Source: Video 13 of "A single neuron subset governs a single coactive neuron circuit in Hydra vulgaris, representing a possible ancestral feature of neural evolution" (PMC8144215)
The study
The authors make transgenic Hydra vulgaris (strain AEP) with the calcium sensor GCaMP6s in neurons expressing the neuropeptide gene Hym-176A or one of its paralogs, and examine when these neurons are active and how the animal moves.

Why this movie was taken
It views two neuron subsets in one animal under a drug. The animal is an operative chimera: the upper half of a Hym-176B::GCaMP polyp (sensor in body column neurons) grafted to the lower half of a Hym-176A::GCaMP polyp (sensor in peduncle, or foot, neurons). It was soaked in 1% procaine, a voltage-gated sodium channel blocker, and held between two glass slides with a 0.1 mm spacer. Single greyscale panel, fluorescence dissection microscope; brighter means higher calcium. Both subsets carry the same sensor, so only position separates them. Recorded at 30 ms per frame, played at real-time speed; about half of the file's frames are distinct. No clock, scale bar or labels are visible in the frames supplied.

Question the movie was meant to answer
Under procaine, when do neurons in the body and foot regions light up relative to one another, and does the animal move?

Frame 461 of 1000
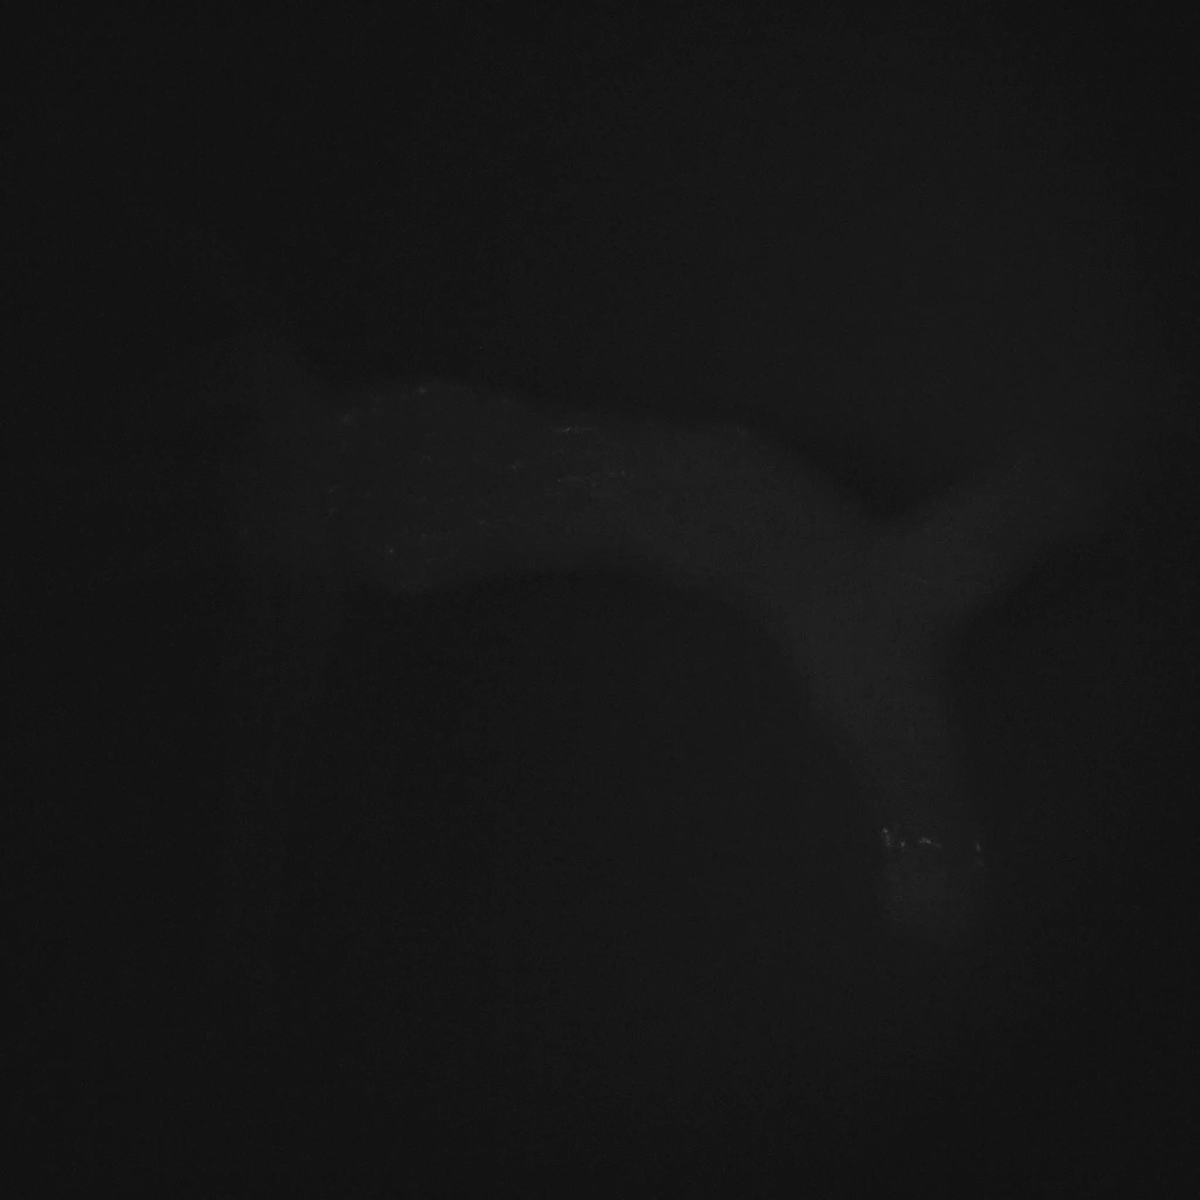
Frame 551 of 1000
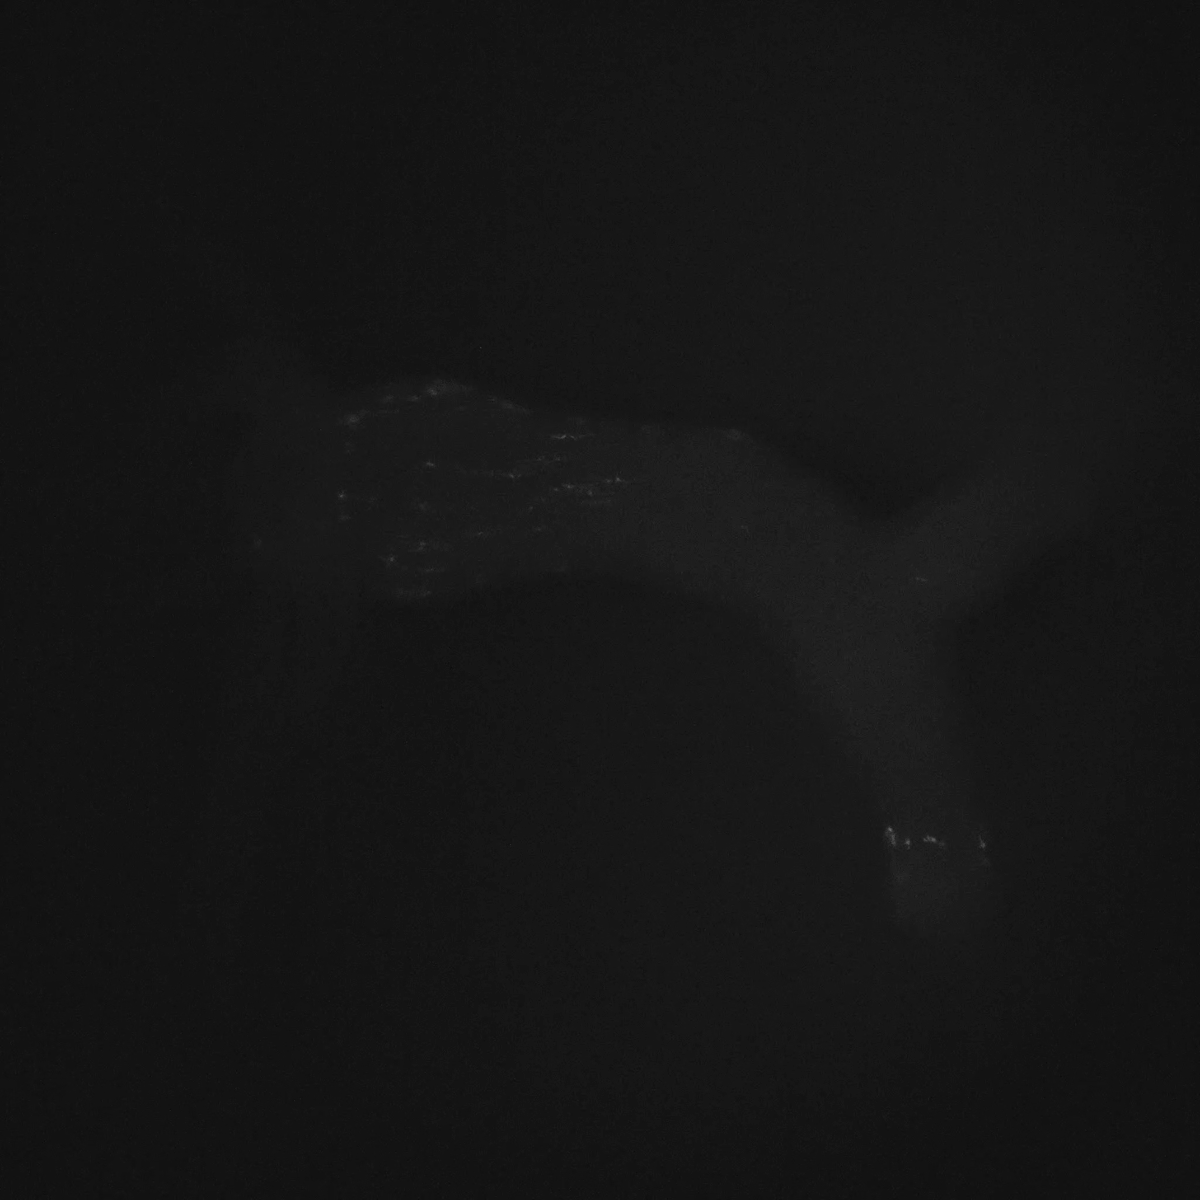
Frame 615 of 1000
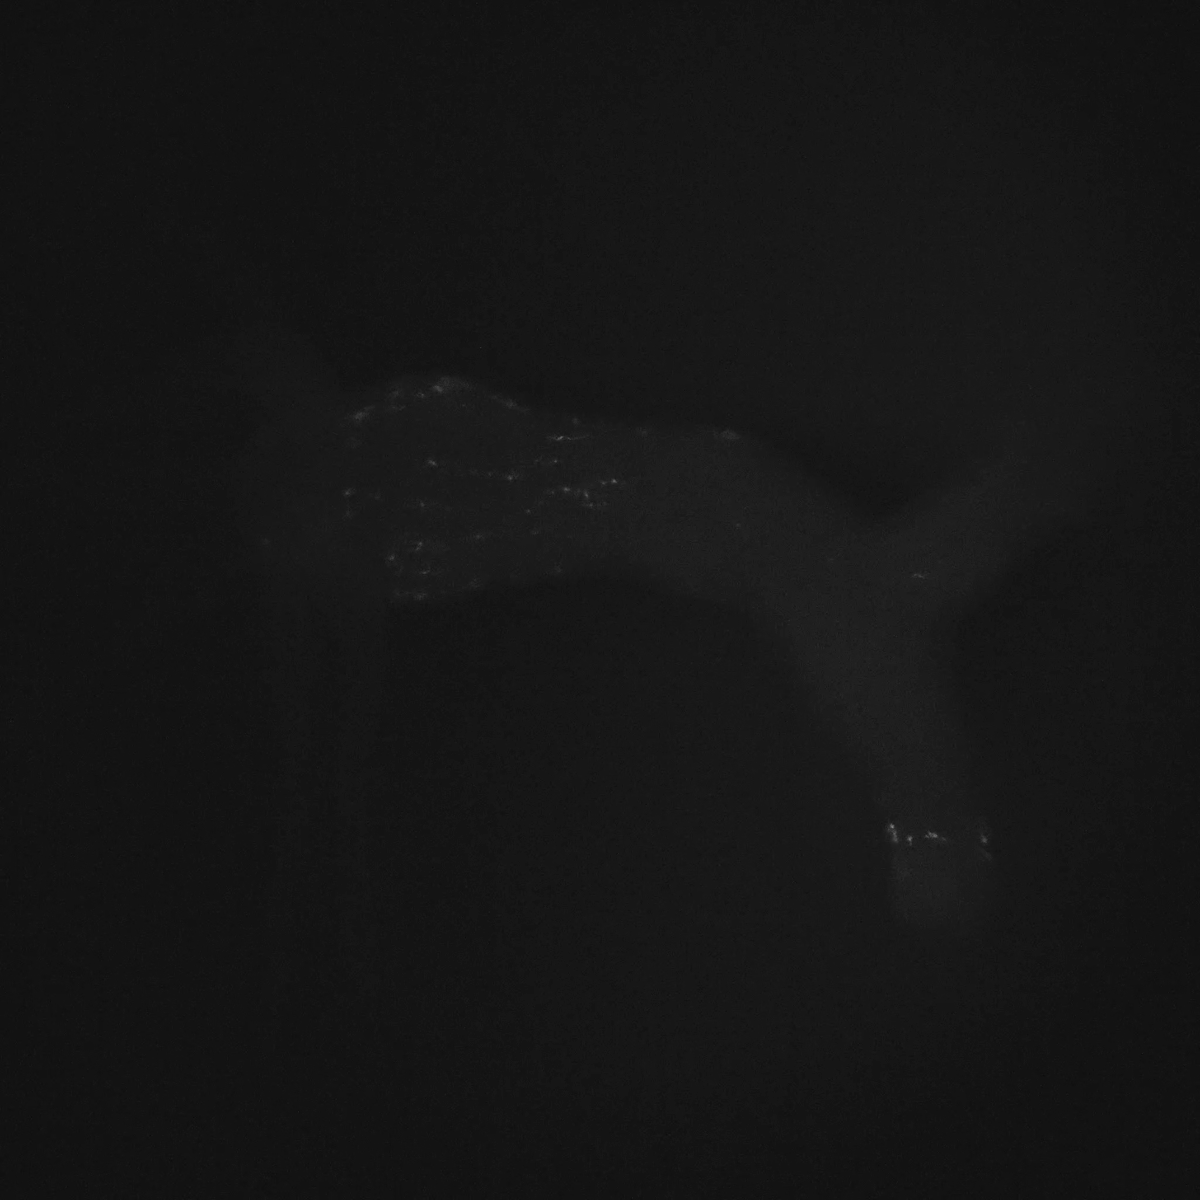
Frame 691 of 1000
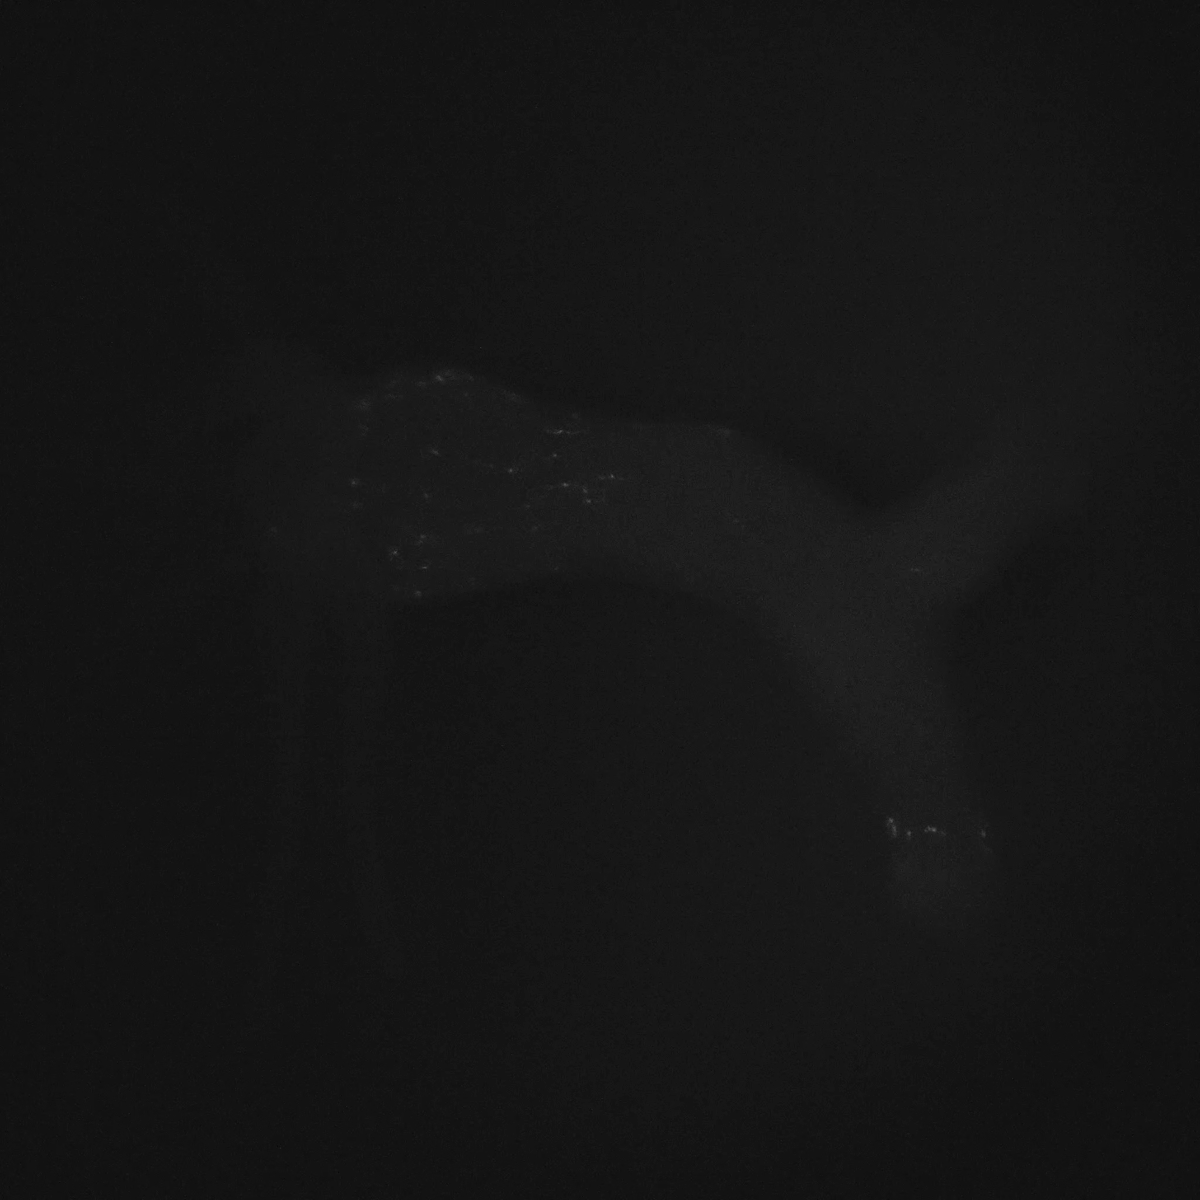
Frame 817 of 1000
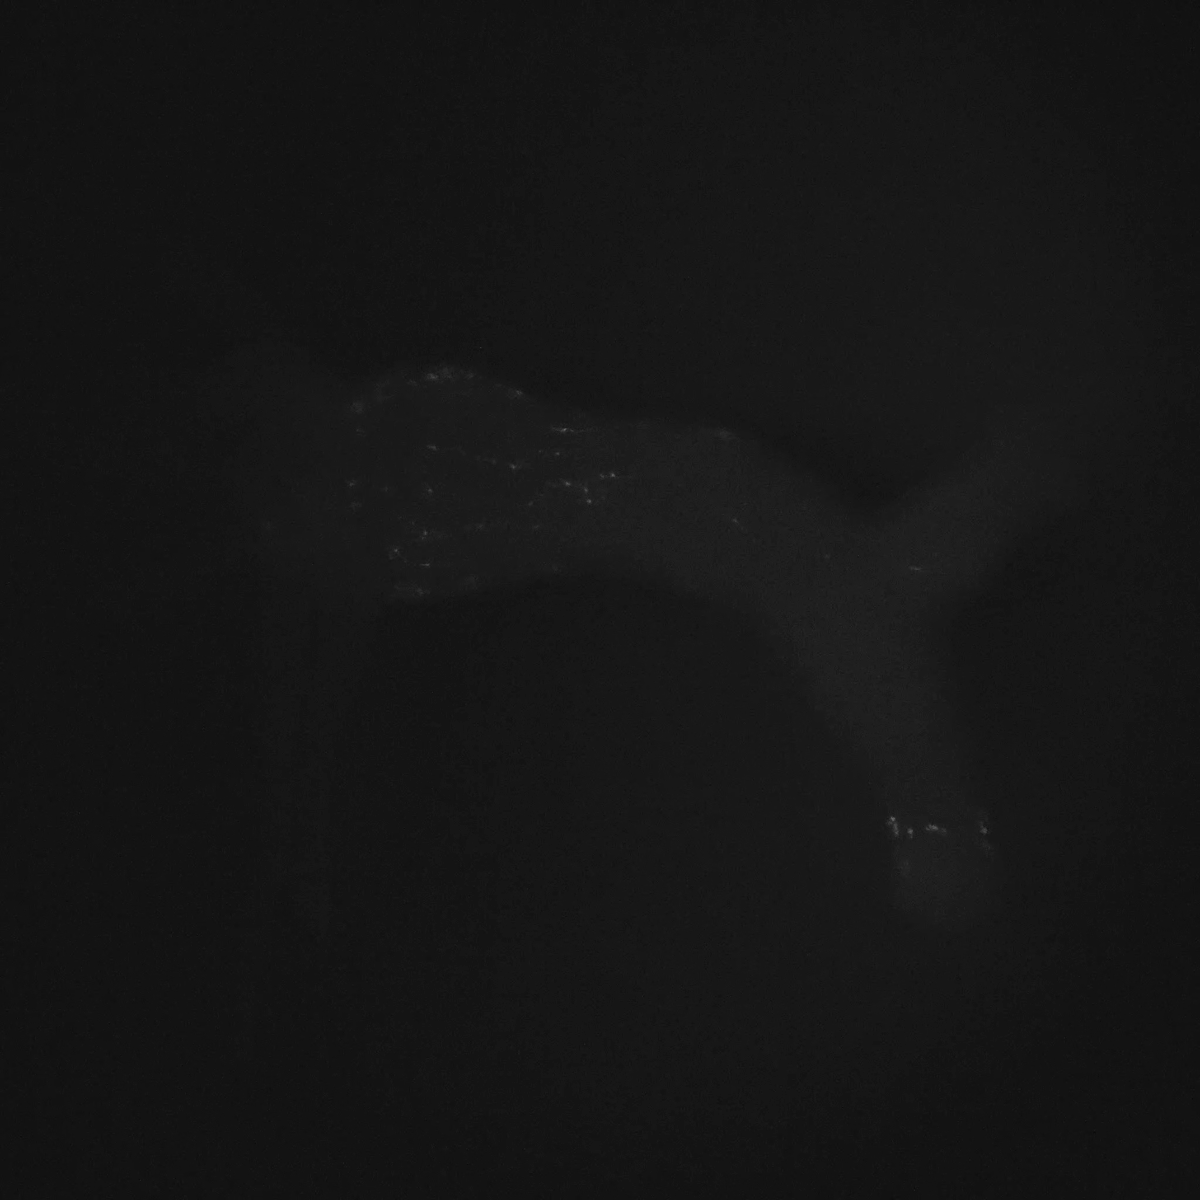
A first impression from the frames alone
Inside the burst the peduncle skips one column step, then rises slightly before the next. Seen: all five volleys start column first, with the peduncle following by about 0.13 to 0.2 s. Within the third volley the column steps up three times, about 0.5 s apart, but the peduncle rises only twice. Its second rise comes about 0.4 s after the column's second step and just before the third. Inference: a simple footward relay does not predict this. The peduncle may have failed once through refractoriness, answered late, or fired first and triggered or shared the column's third step, so the pathway could work in both directions. The lead is under 0.1 s, only a few distinct frames, so it is fragile.

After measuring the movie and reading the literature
Hydra's foot neurons skip, then lead, one pulse
In one drugged Hydra the foot neurons normally fire about a third of a second after the body neurons, but in one burst they showed no response to one body pulse and then fired slightly before the next; the source paper already reports and plots both exceptions.

What cannot be tested comes first: the cause. There is one skipped pulse and one foot-first pulse, in one grafted animal, with no stimulation. Refractoriness, triggering from the foot and a shared source all remain inference, and Movie 12 did not repeat the exception.

Hydra's body and foot carry separate neuron sets that normally flash together as the animal contracts. Procaine stops contraction and pulls them apart: body first, foot 0.32-0.37 s later in five of the movie's seven body steps. The third volley breaks this rule.

The skip is seen. At the column's second step (frame 546) 50 of 50 column spots rise, while the five bright foot cells simply continue their decay (mean -3.9 grey levels against -3.4 to -4.6 in plain decay). Both real foot events give steps of 12.5-20 in five of five cells. One cell does fit a +3.9 step, so a weak response, under roughly a fifth of normal, could hide.

The lead is seen but small. Five of five foot cells rise before the column median, whichever of four windows is fitted. It is 0.10-0.15 s at onset, only 0.06 s at half-rise, and the coarse region average puts the foot one frame later. One to three column cells are as early as the foot. The reader's times should be about doubled, because the paper's clock is 0.03 s per file frame.

None of this is new. The paper reports an 'irregular spike' of the body at 16.31 s and a foot spike at 17.16 s preceding the body's at 17.28 s: frames 544, 572 and 576. Figures 3H and 4G plot them and Figure 4H tests the reversed order. The authors conclude that body and foot are two coordinated circuits. That fits, as does a failed transfer 0.66 s after the foot last fired. A late answer fits poorly: it needs 0.84 s, against at most 0.44 s in seven of seven pairs in Movie 12.

One detail lies beyond the paper. One lower-column cell rises 0.12-0.17 s before the column in this event, and level or later in three others. It starts no later than the foot, which counts against the foot as trigger and hints at a start near the border. But it is one noisy cell of unknown graft origin, barely to twice above its placebo steps, and cells above it show no gradient. I put this at 0.15. Foot-led excitation is itself an old idea: peduncle neurons have been proposed as the contraction pacemaker.

Verdict: a real observation, mis-scaled in time, already reported, plotted and interpreted in the source paper.

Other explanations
1) Late answer to the column's second step: needs 0.84 s against 0.32-0.37 s in 5 of 5 ordinary pairs and at most 0.44 s in 7 of 7 pairs of Movie 12. About 0.1. 2) The foot triggers the column's third step: 5 of 5 foot cells lead the column median, but against it the lowest measurable column cell starts no later than the foot (571-573.5 vs about 574) and half-rises 5.5 frames before it, so the foot need not be the starting point; the half-rise lead is only about 2 frames. About 0.15. 3) A spike born near the body/foot border, or a common input, reaches both nets: compatible with the same data, not separable. About 0.15, overlapping with the leading explanation. 4) Noise, motion or focus artefact: skip and lead appear in per-cell traces and in the authors' own tracking; unlikely for the skip, about 0.05-0.1 for the lead.

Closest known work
PMC8144215 (source, opened) is the nearest: same skip, same foot-first event, same times, same conclusion of two circuits. What is left as new is only the order of one lower-column cell in that event. PMC3882753 (passages opened): proposes peduncle innexin-2 neurons as the contraction pacemaker, so foot-led excitation is an established idea; no timing of this kind. PMC8324302 (passages opened): contraction-burst neurons as one co-active group; cites foot-to-hypostome calcium spread (Szymanski and Yuste 2019, not opened). PMC10942621 (passages opened): ec1 and ec5 both express innexin 2, a possible substrate for coupling. PMC11452936 (passages opened): ec5 belongs to the contraction-burst circuit. PMC7452734 (passages opened): nothing on order. None but the source uses procaine in the passages read.

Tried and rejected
A column-wide headward gradient in the third step (rho -0.70, P = 0.004, n = 15) fell to -0.28 (P = 0.34, n = 14) with cleaner traces and -0.09 without the lowest cell; not claimed. Lowest cell: timing at the second step undetermined (95% -12.5 to +9.5 frames) and the e2 column average fit failed. An earlier draft's flat 4.5-frame foot lead is now given as a range, because it shrinks to about 2 frames at half-rise and reverses by 1 frame in the region average. Movie 11 boxes lose the foot near frame 410. Movie 14: one-frame spikes about every 30 frames and no tracking; of 3 events with a clear upper/low comparison beyond the first, n is 4-10 upper and 4-7 low cells, so it is not used.

